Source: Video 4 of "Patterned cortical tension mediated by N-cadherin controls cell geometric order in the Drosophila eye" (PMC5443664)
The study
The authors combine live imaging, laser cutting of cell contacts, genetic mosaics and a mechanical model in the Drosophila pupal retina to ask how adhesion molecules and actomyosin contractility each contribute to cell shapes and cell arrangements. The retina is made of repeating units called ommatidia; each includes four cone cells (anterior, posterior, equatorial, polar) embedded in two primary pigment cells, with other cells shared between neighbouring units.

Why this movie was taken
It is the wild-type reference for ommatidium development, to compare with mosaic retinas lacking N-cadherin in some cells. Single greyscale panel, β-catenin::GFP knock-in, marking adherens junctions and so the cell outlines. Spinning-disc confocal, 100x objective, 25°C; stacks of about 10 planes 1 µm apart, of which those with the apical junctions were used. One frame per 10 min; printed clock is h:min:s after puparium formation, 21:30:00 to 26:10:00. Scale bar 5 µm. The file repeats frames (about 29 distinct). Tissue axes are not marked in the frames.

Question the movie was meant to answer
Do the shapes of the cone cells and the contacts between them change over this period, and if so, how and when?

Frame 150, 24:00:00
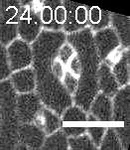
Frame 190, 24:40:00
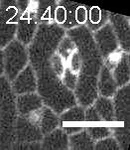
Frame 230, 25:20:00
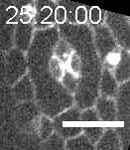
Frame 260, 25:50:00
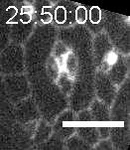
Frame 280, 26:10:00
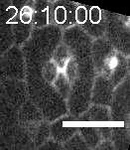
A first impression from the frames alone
A beta-catenin spot returns to one end cone cell and sits on the same contact, at times as a side spur, before the new edge is clearest. Seen: a discrete spot lies inside this cell at 24:30, touches or nears the same arm at 24:40-25:20, is separate at 25:30, and a short spur projects from that arm again around 26:00. At 26:10 the arm looks smoother and the central crosswise edge is clearest. The same end cell also held a spot at about 23:10, while the opposite end cell shows no comparably lasting one. Inference: it could be junctional material internalised from, or delivered to, a remodelling contact, a detached junction fragment, or an apical fold or protrusion seen end-on. The bias to one end cell suggests the two end cells may not contribute equally to the exchange. Published work links endocytosis to this exchange (PMC8180261), so trafficking is plausible but not shown.

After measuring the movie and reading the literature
A lasting adhesion-protein spot in one lens cell
In one developing fly-eye unit a bright spot of adhesion protein stays in one of the two end lens-making cells for about an hour and a half, and similar spots in a second, partly mutant eye last for hours after the cells have swapped neighbours, so the spot is real but a link to the swap is not shown.

What could not be tested comes first: there is no membrane or endosome marker, no depth information and no interval under 10 minutes, so neither the nature of the spot nor traffic to a contact can be shown.

Four cone cells at the centre of each ommatidium exchange neighbours in the early pupa: the anterior-posterior contact closes and the two end cells meet. The first reader saw a β-catenin spot inside one end cell and wondered whether it belongs to this exchange.

The late spot is real. From 24:30 to 26:00 a compact peak sits between the upper arms in 10 of 10 consecutive independent images, against 0 of 7 just before and 1 of 10 in the mirrored place in the lower cell. It is clear of the arms at 24:30, 24:50 and 25:30, and overlaps the right arm in others. The earlier spot at 23:00-23:10 is by the left arm, so it is not a return to the same contact. The lower cell also has a knob at 22:30, and early frames cannot be scored cleanly.

A second retina, Video 5, with E-cadherin::GFP and N-cadherin mutant cells, shows similar spots. Of five ommatidia, two have a strong spot in the upper end cell (35 and 42 of 55 frames, against 1 and 0 below and at most 2 in either side cell), two have a weak one (8 and 3 frames), and one, whose exchange failed, has spots in both end cells, 17 and 6 frames. In the two strong cases upper and lower cells are both mutant, so genotype does not explain the bias.

These data do not favour a link to the exchange. In one ommatidium the spot is present in 27 of 27 frames after 29:30, long after the new contact formed; spots also occur where the exchange failed and without N-cadherin. In the paper's Fig 1A, wild type at 41 h, all seven complete ommatidia I enlarged have bodies carrying both cadherins near the arms, including in the lower end cell. A general cadherin body of cone cells is the simplest reading, though those later bodies may be a different object, and other 41 h images lack them.

The upper-cell bias could be biology, or selected planes catching one cell's body; spot strength does not follow frame sharpness, but that is a weak test of depth.

The nearest opened paper, PMC8180261, shows that dynamin is needed for this exchange; the passages read describe no such body. The source text is silent, while Figs 1 and 6 show the spots. What remains new is persistence and a possible end-cell bias, in two retinas.

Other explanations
1. Material shed from or delivered to the remodelling arm because of the exchange: about 0.18. For: dynamin is required for this exchange (PMC8180261); repeated overlap with the right arm. Against: no budding or fusion resolved; spots outlast the exchange and occur without it.
2. Apical fold, protrusion or junction fragment end-on: about 0.15. For: spur shape at 25:00-25:10 and 26:00. Against: round, isolated for hours in Video 5.
3. Autofluorescent granule: about 0.05. Against: two GFP fusions; antibody Ncad puncta absent from mutant cells in Fig 1F. No unlabelled control.
4. Noise or compression: about 0.02. Against: 10 of 10 frames.
Separately, for the UPPER-CELL BIAS, depth or tilt of the chosen planes explains it about as well as biology (0.5 each way). For depth: planes 1 µm apart and selected; lower-cell bodies in 7 of 7 ommatidia of Fig 1A. Against: same bias in the two strongest ommatidia, whose upper and lower cells are both mutant, and no relation of upper spot strength to frame sharpness (rho 0.20, -0.06, -0.06, 0.02, -0.26; all p above 0.05). Sharpness is only a proxy for depth.

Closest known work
PMC8180261 (opened in part): same cells and exchange; blocking dynamin makes contacts convoluted and stalls or reverses the exchange; Notch needed in Eq and Pl. Same: endocytosis matters here. Differs: the passages read report no cadherin body and no difference between the two end cells.
PMC5443664 (source, opened): figures display cadherin bodies, undiscussed.
PMC2763285 (abstract only): embryo E-cadherin in putative vesicles through Rab5 and Rab11 structures. PMC4760304 (abstract only): p120-catenin promotes E-cadherin endocytosis.
Left as new: only the hours-long persistence and the upper-cell excess, in two retinas.

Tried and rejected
Peak prominence alone misses the spot when it touches an arm, so a curvature detector was used. The wedge detector fails in early Video 4 frames because the smaller cells put their apex inside it. Frame sharpness as a focus test: no relation, not decisive. Naming the upper cell equatorial: follows Fig 5A's convention, but the movies are unlabelled. 41 h ablation films as absence control: weak (few planes, other stage).

